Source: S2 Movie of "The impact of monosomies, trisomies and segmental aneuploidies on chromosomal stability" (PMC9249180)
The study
The authors made a panel of clones with abnormal chromosome content from human hTERT-immortalised retinal pigment epithelial cells (RPE-1) with p53 knocked down by shRNA. They ask whether different kinds of whole-chromosome and segmental gains and losses affect how accurately chromosomes are segregated, scoring divisions by live imaging.

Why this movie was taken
It is one of three example movies accompanying the live-cell scoring of mitosis. Divisions were sorted into lagging DNA, anaphase bridges and others (multipolar spindle, polar chromosome, cytokinesis failure, binucleated cell). A single greyscale panel shows DNA, according to the methods stained with SiR-DNA (0.25 µM); cell outlines and spindles are not labelled. Widefield DeltaVision Elite, 20x 0.75 NA lens, 2x binning, 37°C. The methods give one image every 5 min; the file has 24 frames, with no printed clock or scale bar. The clone filmed, and whether it is a control or aneuploid line, is not stated.

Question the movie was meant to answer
How does the DNA behave as a cell divides, is it separated cleanly between the daughters, and if not, which category of error fits?

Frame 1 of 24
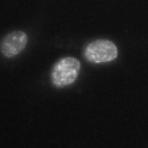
Three RPE-1 cells are in view, each known only by its nucleus, because SiR-DNA binds DNA and leaves cytoplasm, membrane and spindle unseen. In a normal division, condensin packs the replicated chromosomes into compact rods, the nuclear envelope breaks down, and microtubules capture the kinetochores of each sister pair from opposite poles. The spindle checkpoint delays anaphase until kinetochores are attached; separase then cuts cohesin and the sisters move apart. The checkpoint does not reliably detect a kinetochore held by both poles, which can leave a chromosome lagging, while fused or still-entangled chromatids can stretch into a bridge. Aneuploidy may make such errors likelier by unbalancing gene dosage, and with p53 knocked down, cells that missegregate are less likely to arrest. The movie tests whether one division separates its DNA cleanly.

For now all three nuclei are intact, with smooth oval outlines, so none has visibly passed envelope breakdown. The middle nucleus has the coarsest, brightest chromatin, in clumps and short strands, so it may be in G2 or starting prophase condensation; ordinary heterochromatin could look similar at this resolution. The neighbours look more like interphase, one finely textured, the other dimmer with a few dense foci. No micronucleus is evident beside any of them.

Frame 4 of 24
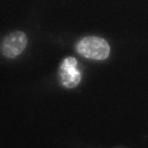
The middle cell is entering mitosis, which supports the earlier suspicion of G2 or prophase. Over about 15 minutes its nucleus narrows and folds: a bright strand and slight notch appear first at the margin facing its neighbour, the notch deepens, and SiR-DNA then concentrates sharply beside it. Condensin, with Cdk1 active, is probably compacting the chromosomes. In other cultured cells, dynein on the nuclear envelope pulls along centrosomal microtubules and folds the envelope inward before it tears, so a centrosome may sit in this notch; neither is labelled here. Pressure from cell rounding could also contribute.

The brightest mass may be chromosomes gathering at the fold, but widefield also adds up overlapping layers of DNA. Dimmer, rounded lobes remain at both ends, so this is late prophase or the start of envelope breakdown, with no metaphase plate yet. Both neighbours keep smooth outlines and interphase chromatin, so the brightening belongs to this cell.

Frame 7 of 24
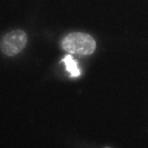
The middle cell has gone from prophase to a nearly complete metaphase plate in about 15 minutes. Its chromatin first resolves into coarse, separate clumps, then the rounded nuclear outline gives way to a ragged bar with arms curving out on opposite sides, so the envelope has probably broken down in this step. Within the next 5 minutes most of those arms are drawn into the bar. This is congression: in human cells, kinesins such as CENP-E carry peripheral chromosomes along microtubules toward the equator, and paired kinetochores then become attached to opposite poles. A single compact bar fits a bipolar spindle lying across it, though the spindle is unseen.

One small projection still points off the plate near the end beside the neighbour. It may be a chromosome still aligning or just a protruding arm; the plate is too bright to tell. The sisters have not separated, so no segregation error can be scored yet. The neighbours remain in interphase.

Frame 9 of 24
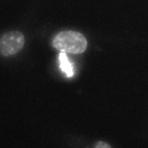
The middle cell is finishing congression and holding at metaphase. The projection seen earlier is gone after 5 minutes, when a fine spike is visible farther along the same face; 5 minutes later that too is gone, leaving a smoother plate of nearly the same width. These were probably arms or late-aligning chromosomes being drawn in as kinetochores gained attachments to both poles. The sisters have not parted over these 10 minutes, so cohesin probably still holds them while the last unattached kinetochores, if any, keep the checkpoint active and restrain APC/C. A hold this short is ordinary in RPE-1 cells and does not suggest arrest.

A bright spot now joins the plate's end to the neighbouring nucleus. It could be a chromosome at the plate's edge or the neighbour's own heterochromatin, which already had a focus there; overlapping widefield signal cannot separate them. It is not an anaphase bridge, since anaphase has not begun. The neighbour remains in interphase, and a fourth nucleus is moving into view, probably by migration.

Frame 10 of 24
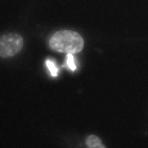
The middle cell has entered anaphase: within one 5-minute interval its plate has split into two compact, roughly parallel bars moving apart across the former plate, which confirms a bipolar spindle. The checkpoint has therefore been satisfied, and APC/C has presumably triggered securin and cyclin B destruction, freeing separase to cut cohesin. Shortening kinetochore fibres and spindle elongation probably both drive the separation, but with no poles labelled their shares cannot be told apart.

The separation is not entirely clean. A small, faint SiR-DNA spot lies between the bars, nearer the daughter beside the neighbour, with a weak haze toward the other. It could be a lagging chromatid held back by a kinetochore attached to both poles, a trailing arm, or part of a thin bridge from entangled or fused chromatids. No continuous strand is resolved, so lagging DNA is the better provisional fit. The bars look similar in size, but a one-chromosome imbalance would not show.

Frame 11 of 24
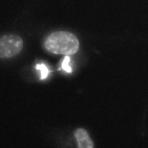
The dividing cell is in late anaphase, perhaps nearing telophase, and its two chromosome sets are still separating, though more slowly: the gap between their centres grows by roughly a fifth in this 5 minutes, so most of the movement came in the previous interval. Both sets now curve with their hollow side toward the poles, as expected when chromosomes gather around a spindle pole, and neither has begun to decondense.

The segregation fault has persisted. The spot stays beside the daughter next to the neighbour and has moved with it, while the opposite daughter now trails a fine spike pointing almost straight at it. That alignment shifts my earlier preference for lagging DNA toward a thin anaphase bridge, probably fused or entangled chromatids being stretched. The middle is nearly dark, so the bridge may have snapped or become too thin for SiR-DNA to show; a lagging chromatid plus an unrelated trailing arm is still possible. The surrounding nuclei remain in interphase.

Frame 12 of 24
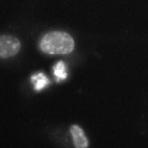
The dividing cell has moved from late anaphase into telophase. Both chromosome sets have lost their solid, curved-bar shape and become broader, lobed masses with dimmer gaps inside. With Cdk1 activity low, phosphatases are probably reversing mitotic phosphorylation, so chromatin loosens while new nuclear envelope, unseen here, assembles on it. Separation has stopped: the sets lie slightly closer than 5 minutes ago and their axis has turned, probably as cytokinesis and respreading reposition the daughters.

The spike on the far daughter has gone, and no strand crosses the gap. The spot beside the other daughter is no longer separate; a small lobe on that mass, toward its sister, may be the same DNA rejoining. Retraction of a broken or resolved bridge fits, as does a lagging chromatid caught up late, so the category stays open. Whether the lobe merges, buds or becomes a micronucleus should show as envelopes close. That daughter has also parted cleanly from the interphase neighbour, so their earlier contact was only overlap or close packing.

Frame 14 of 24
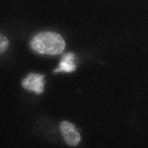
The daughters are rebuilding interphase nuclei and moving apart, and the shared DNA defect has reappeared as a tail. Over 10 minutes the gap between their centres widens by about three-quarters, mostly because the daughter beside the neighbour shifts along that nucleus. This late in exit, cell respreading and migration probably drive it rather than the spindle. The far daughter decondenses first, becoming broader and finely textured; its sister stays denser, perhaps lagging in decondensation or simply thicker, since widefield adds up depth.

At 5 minutes each daughter has a point aimed at the other. The far one's then flattens, while its sister's lobe is drawn into a tail with a small tip. Such alignment and stretching favour an anaphase bridge, so my idea that this DNA was being retracted was premature. A thread too thin to detect may still tether them, or it may have broken; a trailing lagging chromatid fits less well. No separate micronucleus has formed.

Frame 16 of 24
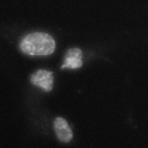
Both daughters are settling into early G1, and the daughter with the tail is catching up with its sister. Over 10 minutes its densest region dims steadily and its body broadens, which supports delayed decondensation, although flattening as the cell respreads would also spread the DNA thinner.

The tail persists but becomes shorter and blunter, probably because its chromatin is loosening or tension on it has eased. It remains continuous with the nucleus, so it is probably enclosed in the same envelope as a nuclear protrusion; no separate micronucleus is visible. It still points at its sister, whose facing corner rounds and then sharpens again, but no DNA crosses the gap. This keeps a resolved, broken or undetectably thin bridge as the best fit.

The daughters have stopped separating. They shift the same way at nearly constant spacing while the interphase neighbour moves oppositely, so this is cell movement rather than field drift. An intercellular bridge or DNA thread may still link them, but shared migration could look the same.

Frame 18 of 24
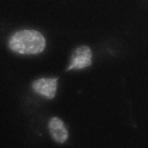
The daughters are pulling apart again in early G1, and the DNA between them now behaves like a tether under tension. Their centres separate by about a quarter, mostly in the last 5 minutes, and both nuclei deform along the same line: the tail stretches into a tapered spike while the sister's facing corner is drawn into a sharp point. A barely detectable trace of SiR-DNA lies between the two tips, but blur from the tips could account for most of it.

The paired deformation makes a persistent anaphase bridge the best category and weakens my earlier option that the bridge had already broken, since a severed strand should not load both nuclei at once. The force probably comes from actomyosin-driven spreading and migration in opposite directions. In other RPE-1 experiments, bridges can last for hours into interphase and break when actomyosin forces stretch them, damaging the chromosome (PMC7347108). Cytoskeletal pulling towards the midbody could also sharpen the nuclei, and without a resolved thread it cannot be excluded.

Both daughters continue to dim and broaden, so the bridge has not stopped decondensation. No separate micronucleus is visible.

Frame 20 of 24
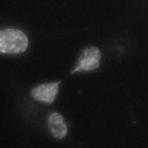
The chromatin bridge still seems to be under load as the two early-G1 daughters migrate apart. Their centres separate by about a sixth over 10 minutes and the gap between the facing tips widens by about a third, but lengthening nuclei still take up rather more than half of the added distance. The tailed daughter's spike extends, and its sister's sharp corner is drawn into a slender spike on the same line. A bridge anchored in both nuclei would stretch itself, chromatin and lamina together in this way. A snapped bridge should let the spikes recoil, and neither does; in other human cells, strong nuclear deformation depends on the bridge being intact (PMC12528419).

Only a trace of SiR-DNA lies along the gap, about as faint as before and hard to separate from blur of the tips, probably because the thread holds little DNA per length. Continuity is therefore inferred from the paired deformation, and pulling through cytoskeleton at the midbody remains possible. In other human cells, Aurora B delays abscission when chromatin spans the midbody (PMC8699595), which could be keeping these daughters joined. Their widening separation argues against a binucleated outcome, and no separate micronucleus is visible. The large interphase neighbour is migrating out of view.

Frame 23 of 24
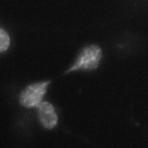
The chromatin bridge still appears to couple the two early-G1 daughters, and both the presumed bridge and the nuclei are lengthening. Their centres separate by about another fifth over 15 minutes, mainly because the sister migrates away while the tailed nucleus shows little net movement. The gap between the tips widens by about two-fifths, and further tapering of the nuclei takes up roughly the other half of the added distance. In the middle 5 minutes the sister's tip retreats and the whole tailed nucleus shifts after it, tip and body together, as expected if the sister is pulling on it, although its own cell could also have moved. Over the whole interval its tip moves toward the sister more than its body does, so chromatin is probably being drawn out of a nucleus partly held by its own cytoskeleton. The sister's thin spike has broadened into a cone, so deformation reaches its nuclear body.

Neither tip recoils, and only a trace of SiR-DNA extends into the gap, so an intact bridge remains an inference; a shared midbody linkage could contribute. No separate micronucleus is visible. An interphase nucleus now abuts the sister, probably through migration and overlap, with no sign of fusion.

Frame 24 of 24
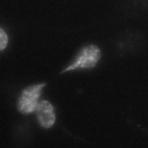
The movie ends with the early-G1 daughters still apparently coupled, about 70 minutes after anaphase was first seen. Their centres separate by a further 5 to 8% as the sister moves away and slides along the interphase nucleus beside it. The tailed nucleus's body stays almost in place, yet its spike lengthens toward the retreating sister while keeping its width and brightening slightly, so more chromatin is probably being drawn out of that nucleus. The sister's cone narrows into a bent beak, perhaps because its nucleus turns while the tip remains held. The gap between the tips widens only slightly and neither recoils, as expected if they are still joined.

No SiR-DNA thread is resolved in the gap, where the trace is now weaker, so thinning or a very recent break cannot be excluded, and a pull through the midbody cytoskeleton remains possible. The best category is an anaphase bridge: most DNA separated into two nuclei, but not cleanly. No micronucleus is visible. Which chromosome and lesion formed the bridge cannot be told here. In other RPE-1 cells, illuminated SiR-DNA itself entangles chromatids, although its typical bridges are massive and join nearly all of them (PMC10509460), unlike this thin one.

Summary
In mitosis, condensed sister chromatids attach to opposite spindle poles, and separase cuts the cohesin holding them once the checkpoint is satisfied. Here one RPE-1 cell enters prophase by about 15 min, its nucleus folding as SiR-DNA concentrates. It loses its nuclear outline and forms a nearly complete metaphase plate by 30 min, then draws in the last projections by 40 min. Anaphase begins between 40 and 45 min. Two similar DNA masses separate, but a faint spot remains between them, and at 50 min a spike on the far daughter points toward it. The chromatin loosens in telophase at 55 min. From 60 to 65 min one daughter carries a tail aimed at its sister. As the early-G1 cells move apart from about 80 min, probably by migration, both nuclei stretch along one line. By 115 min one is drop-shaped and the other beaked, as expected if unresolved DNA still tethers them. (Times assume 5 min per frame.)

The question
The movie answers this partly. The cell aligns its chromosomes and divides its DNA into two nuclei, each holding about half the mother's SiR-DNA signal within several percent, too coarse to exclude the gain or loss of one chromosome. The separation is not clean, and anaphase bridge is the best category. Frames 10 and 11 show DNA left between the separating sets but no continuous strand, so lagging DNA was possible then. The paired, aligned deformation in frames 18 to 24 favours a bridge; in the authors' lagging-DNA example, the fragment rejoins and the daughters carry no facing tails, although that movie ends about 20 min after anaphase. Only a trace of SiR-DNA lies in the gap, hard to separate from blur of the tips and weaker at the end, so continuity is inferred and pulling through the midbody remains an alternative. No multipolar division, binucleated cell or separate micronucleus is seen. Cytokinesis cannot be scored directly without cell outlines, and the movie cannot link the error to any karyotype. Illuminated SiR-DNA can itself cause bridges in RPE-1 cells, though typically massive ones (PMC10509460), so the dye is a possible but poorly matching cause.

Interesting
1. The error's identity became clearer after mitosis. At 45 min it resembled lagging DNA; at 85 min, a bridge. Scoring anaphase alone might therefore misclassify thin bridges. I am moderately sure. Imaging a centromere marker with higher-resolution DNA, plus PICH or BAF for ultrafine or persistent bridges, would test this; a histone marker in place of SiR-DNA would exclude a dye effect.

2. Nuclear shape seems to record a tether. From 85 to 115 min the distance between nuclear centres grows by about half. The gap between the tips roughly doubles, taking up about half of that distance, and the nuclei lengthen toward each other by the rest, so the presumed bridge, chromatin and lamina may all be under load. I am fairly sure of the deformation, less sure that DNA transmits the force. Cutting the gap by laser should make both tips recoil; inhibiting myosin or labelling lamin and the midbody would help separate DNA from cytoskeletal pulling.

3. The daughters decondense unevenly. The tailed nucleus stays denser at 65 min and nearly catches up by 75 to 85 min. The trapped DNA might delay its exit, perhaps through local Aurora B, but greater thickness could look the same, so confidence is low. Confocal volumes, an Aurora B sensor and clean divisions for comparison would test it.

